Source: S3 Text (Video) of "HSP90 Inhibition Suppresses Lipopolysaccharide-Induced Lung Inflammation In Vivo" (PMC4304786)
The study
The authors test what ganetespib, an HSP90 inhibitor, does in a mouse model of lung inflammation induced by bacterial lipopolysaccharide. As part of this they film isolated neutrophils in culture to see whether compounds affect their survival directly.

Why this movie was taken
It belongs to a set of live-imaging videos comparing vehicle (DMSO), ganetespib and SN-38, the active metabolite of irinotecan, used as a comparison compound. Here, neutrophils purified from mouse bone marrow were given 10 µM SN-38 (in DMSO) for 15 min before 10 ng/mL G-CSF, a survival factor, was added. Cells were labelled with Cell Tracker Green (green); propidium iodide in the medium (red) stains cells whose membrane is no longer intact. The colours appear to be overlaid on a transmitted-light image (not stated in the paper). Single panel, wide-field microscope, 10x objective, 37°C, one image per hour; the printed clock runs from 1 to 25 hrs. Scale bar 100 µm.

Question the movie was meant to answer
How do the number, appearance and staining of neutrophils kept with G-CSF and SN-38 change, if at all, over about a day?

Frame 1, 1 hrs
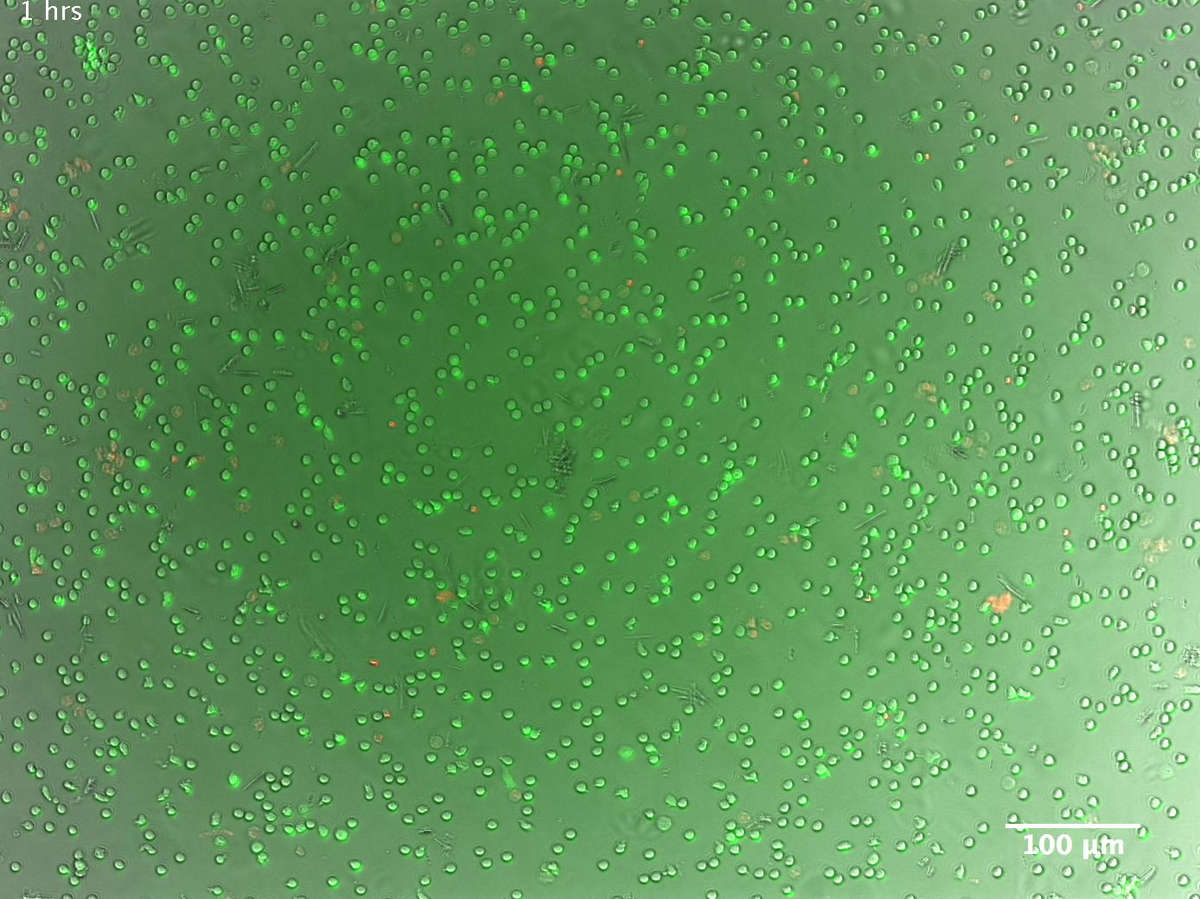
Neutrophils from mouse bone marrow are short-lived, post-mitotic cells that normally die by built-in apoptosis within about a day in culture. In other work, G-CSF delays this, partly by sustaining short-lived survival proteins such as Mcl-1. SN-38 traps topoisomerase I on DNA, which is most lethal when replication forks collide with the trapped complexes. Mature neutrophils do not replicate DNA, so they may be spared. Blocked transcription could still deplete Mcl-1, as a transcriptional kinase inhibitor does in human neutrophils [PMC3261871]. The movie tests whether G-CSF can keep them alive despite the drug.

At 1 h the population is mostly viable: over a thousand separate, smooth, round cells about 8 µm across exclude propidium iodide and hold Cell Tracker Green, although unevenly, which requires an intact membrane. Some are elongated or irregular, suggesting that they are polarising or crawling, but one frame cannot show movement. A minority, somewhat under a tenth, single or clumped, have let propidium iodide reach their nucleic acids, and many look flat and grainy. These cells probably died during isolation, since an hour is early for drug-induced death to have reached membrane rupture. Unlabelled needles and bundles lie among the cells. The vehicle culture has only a few small ones, so most came with the drug and are probably precipitated SN-38, which is poorly water-soluble [PMC4631600]; the dissolved dose would then be below 10 µM.

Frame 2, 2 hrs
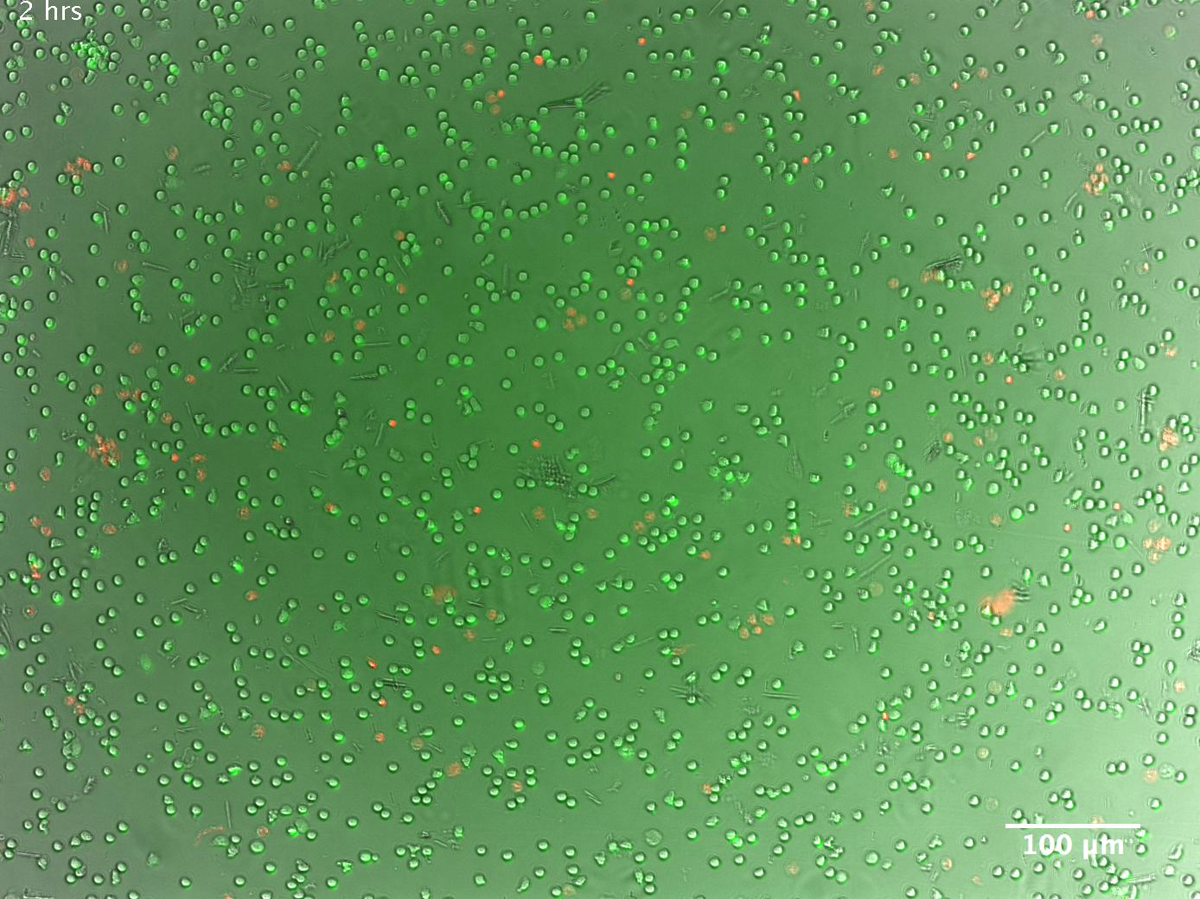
The neutrophils remain largely viable over this hour. Most still exclude propidium iodide and stay round and refractile, with no widespread shrinkage or blebbing, so there is no sign of a rapid toxic effect of SN-38. This is too early to credit G-CSF, since loss of Mcl-1 and the caspase phase that follows would probably take several hours.

Most intact cells have changed neighbours, while roughly two in five propidium iodide-positive cells remain at or near their earlier positions. A minority with irregular, tapered outlines may be crawling. However, round cells in the vehicle culture relocate just as often over this hour, so much of the shuffling could be drift of cells that have barely attached.

Propidium iodide is clearly brighter: strongly stained cells become about five times as numerous, while the total rises only by about a third. Dye is probably still loading onto the nucleic acids of cells that died earlier, with perhaps a few new deaths. The needle bundles persist and some are rearranged, still consistent with undissolved drug.

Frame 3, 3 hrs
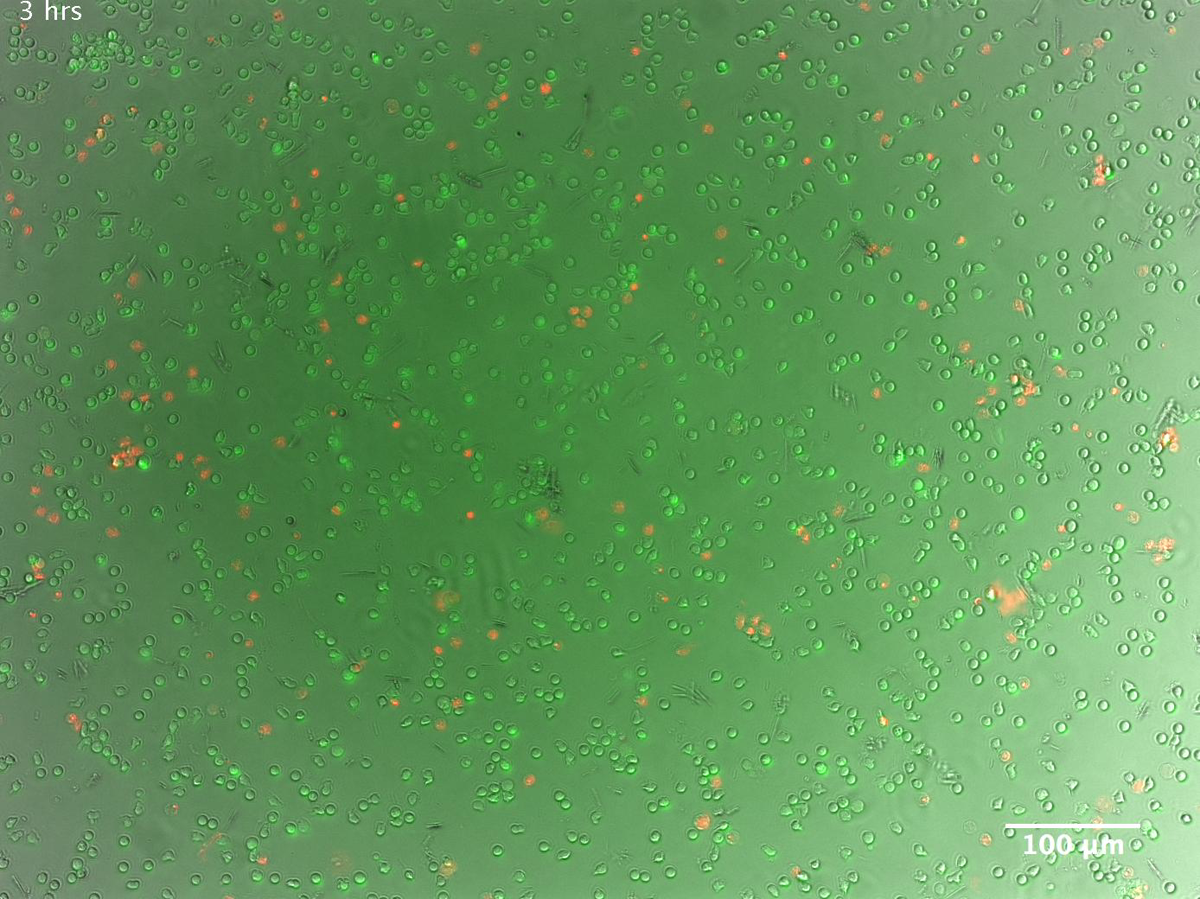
The neutrophils still hold their membranes intact three hours in, and more of them now look polarised: many round cells have become oval, teardrop-shaped or angular. This shape change probably reflects actin-driven spreading and crawling. G-CSF and contact with the dish do not explain it alone, because vehicle cells with both are still mostly round at 3 h; the drug, the needles or the more numerous dead cells are likelier triggers. Blebbing and fragmentation, which would indicate apoptosis, are not widespread. Part of the flatter, less refractile look and the weaker Cell Tracker Green comes from a focus shift, so the dimming should not be read as dye leaking from dying cells.

Fewer than one in ten living cells hold their position over this hour, against about a quarter of propidium iodide-positive cells and more living cells in vehicle, which now favours crawling over drift of the whole layer. Needle bundles have also moved or turned, perhaps nudged by crawling cells, although loose material could drift.

Propidium iodide is modestly brighter and marks somewhat more cells. Continued loading of earlier dead cells, with a few new ruptures, could explain this; no wave of SN-38-induced death is visible.

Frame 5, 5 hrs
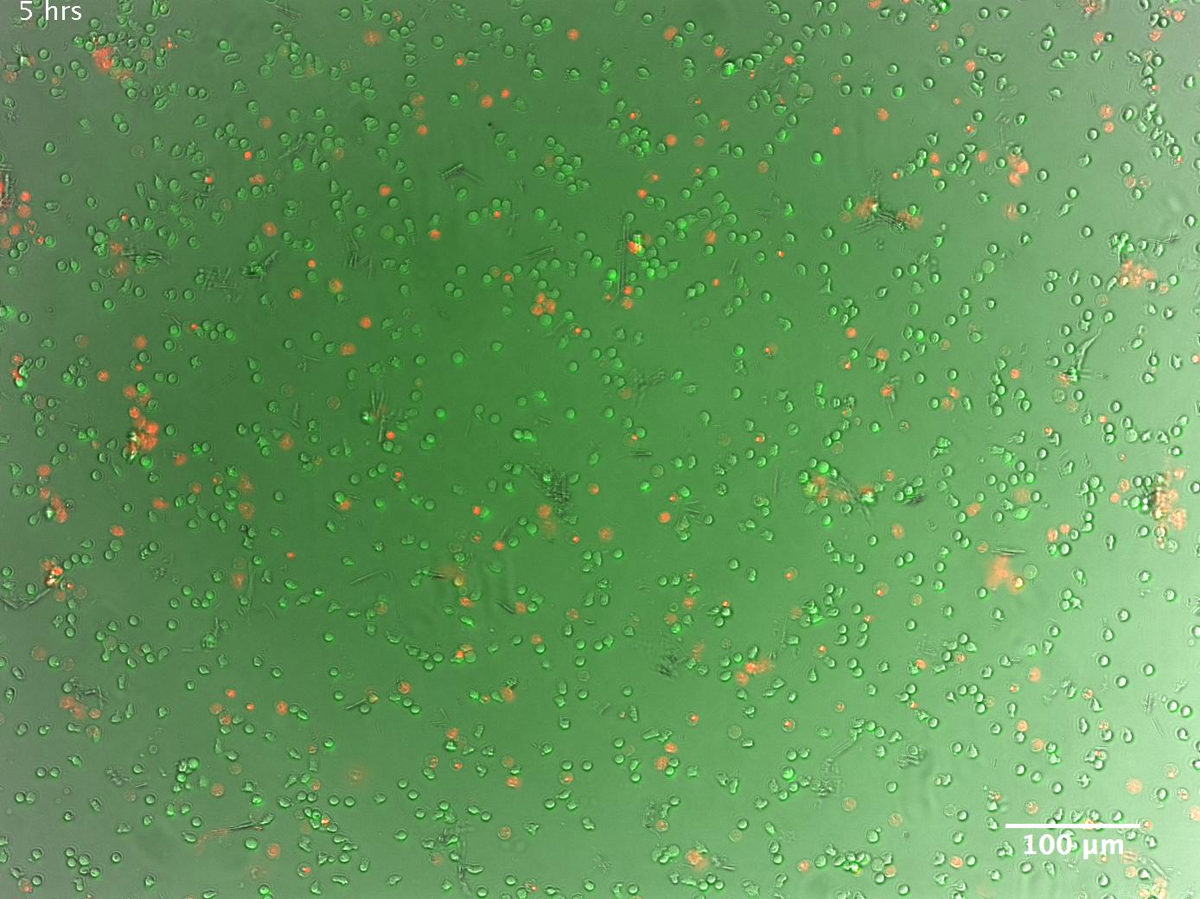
The neutrophil population is still mostly alive at 5 h, but slow loss continues: propidium iodide now marks roughly a quarter of cells, scattered as singles and in clumps, while most neighbours still exclude it. Some stained cells are small, bright points, probably condensed nuclei of apoptotic cells that later ruptured; others are broad and grainy, as expected of swollen, lysed cells. In the vehicle culture only about one cell in eight is stained at this time. That culture also started with fewer dead cells, but its share has risen by about half as much, so the SN-38 condition has probably begun to add to ordinary attrition.

Living cells keep irregular, tapered outlines, whereas vehicle cells are mostly round, and they go on changing neighbours. Intact and dead cells now gather at several needle bundles. One bundle carrying a brightly labelled, propidium iodide-positive clump has turned and shifted by about 50 µm within the last hour. Neutrophils are probably pushing or tugging the needles, perhaps attracted to crystals or dead cells, although passive sticking and drift could do the same. Dead cells are displaced too, in different directions: only about a fifth hold position over an hour, against about two-fifths in vehicle, as expected if motile neighbours are jostling them.

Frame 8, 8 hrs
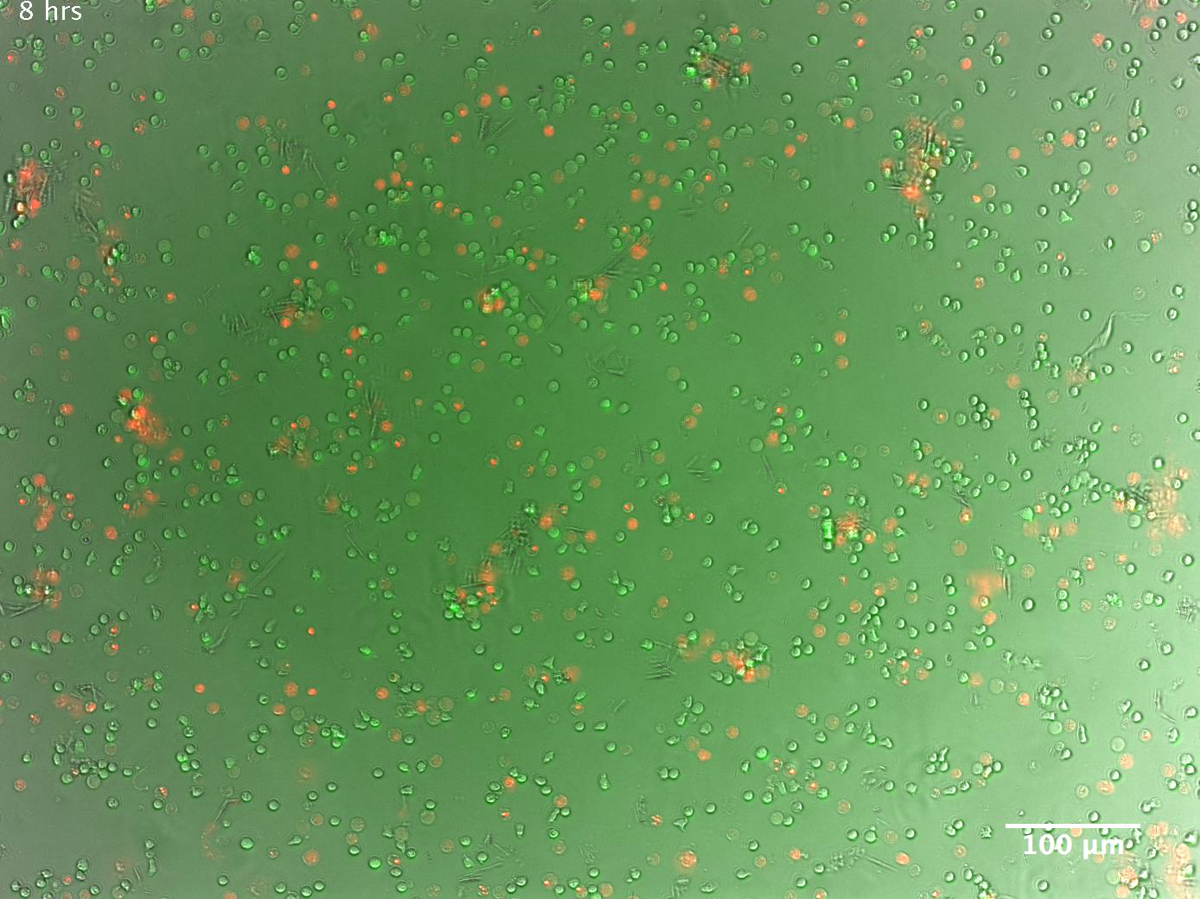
The surviving neutrophils are gathering into aggregates around dead cells and needles, while death continues one cell at a time. By 8 h several foci hold intact, Cell Tracker-labelled cells packed against propidium iodide-positive ones, and gaps have opened between them. Two needle-and-cell groups that lay apart at 6 h have joined by 7 h, and other clusters shifted in different directions. This strengthens the case for cells hauling material over uniform drift. The vehicle culture, nearly free of needles, forms no comparable aggregates. In other work, neutrophils swarm by relaying LTB4 from dying cells or particles; that may be happening here, perhaps with attempts to engulf needles too long to enclose, but engulfment cannot be resolved.

Propidium iodide marks more scattered cells, some with compact bright nuclei, and now reaches about two in five. Others are pale, enlarged discs with little of either dye, probably swelling as their membranes begin to fail. Many neighbours remain intact, so there is no synchronous killing. In vehicle the number of stained cells has barely risen since 6 h, so continued loss here points to the drug condition rather than to ageing alone. Blurred propidium iodide in the aggregates probably comes from stacked dead cells, though released DNA is possible.

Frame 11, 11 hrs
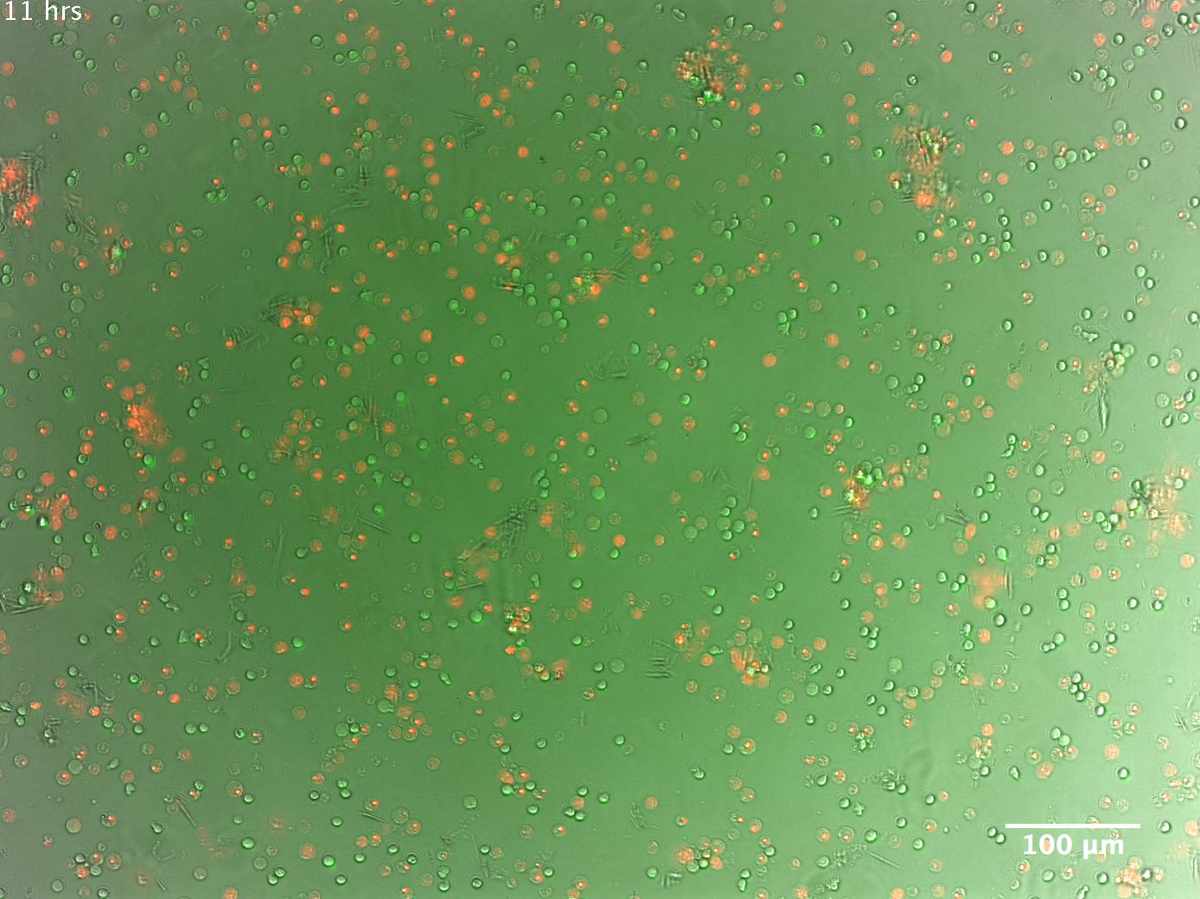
The neutrophils have moved from slow attrition into a faster phase of death: roughly 95 more cells stain with propidium iodide in each hour from 8 to 11 h, against about 35 per hour from 5 to 8 h. Stained cells overtook intact, Cell Tracker-labelled ones at about 9–10 h and are now around twice as numerous. Many are pale, swollen discs holding one or a few compact bright spots. That fits apoptosis followed by secondary necrosis: the chromatin condensed first, then the cell swelled and its membrane failed because no phagocyte cleared it. This supports the 8 h reading of the pale discs as failing cells.

Vehicle neutrophils given the same G-CSF show no such phase: most are intact at 11 h and their dead fraction is almost flat. Normal ageing is therefore not enough to explain the loss, and the SN-38 condition overrides G-CSF protection. The delay of several hours suits gradual loss of survival proteins such as Mcl-1 after blocked transcription, but the movie reports neither, and the needles could contribute.

Intact cells remain, though fewer, and more of them are round, suggesting less crawling. Several aggregates have lost live cells and are now mostly dead, so the gathering is no longer building. Some needles still shift, so movement has not stopped.

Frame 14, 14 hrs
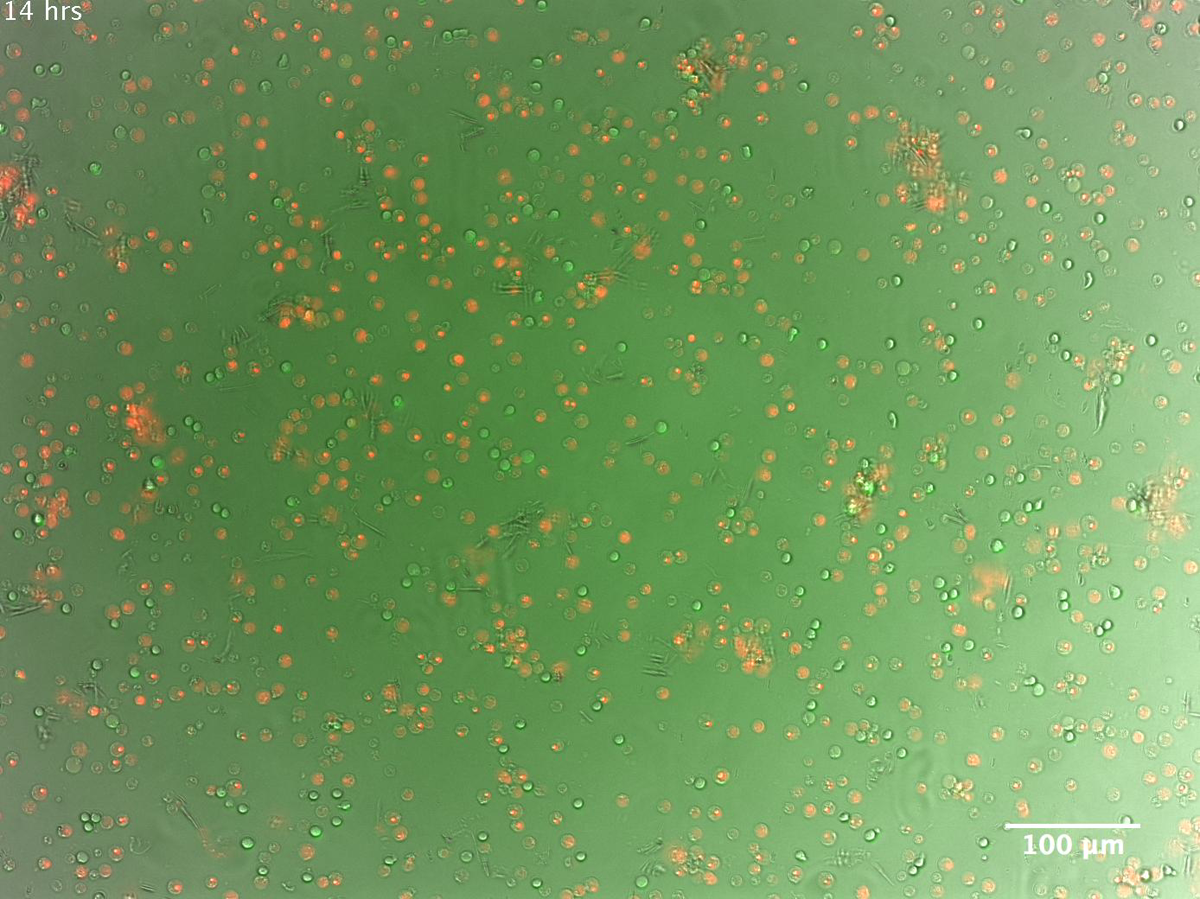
Death dominates the neutrophil population, and the fast phase is now running out of cells. Intact, Cell Tracker-retaining cells thin out hour by hour until propidium iodide-positive discs outnumber them at least fourfold at 14 h. New staining slows from about 60 cells in the first hour after 11 h to about 25 per hour. The lack of a single step suggests that each cell crosses its apoptotic threshold separately. G-CSF is clearly not holding most of them back here, although vehicle cells with G-CSF remain mostly intact at 14 h, so most of this loss belongs to the SN-38 condition.

Most corpses stay whole as wide discs with one compact bright spot, probably condensed chromatin in a permeable cell. The fainter signal across the disc may be propidium iodide bound to RNA or dispersed chromatin. Few seem to be cleared, as expected with few or no macrophages present.

More corpses now hold their places, about a third or more over each hour against a fifth at 5–8 h, and most needle bundles are still, which fits a shortage of live cells to push or pull them. One aggregate still rearranges its needles and holds bright intact cells, and a few survivors elsewhere are elongated, so some motility probably persists. These survivors may be younger neutrophils, or contaminating longer-lived marrow cells.

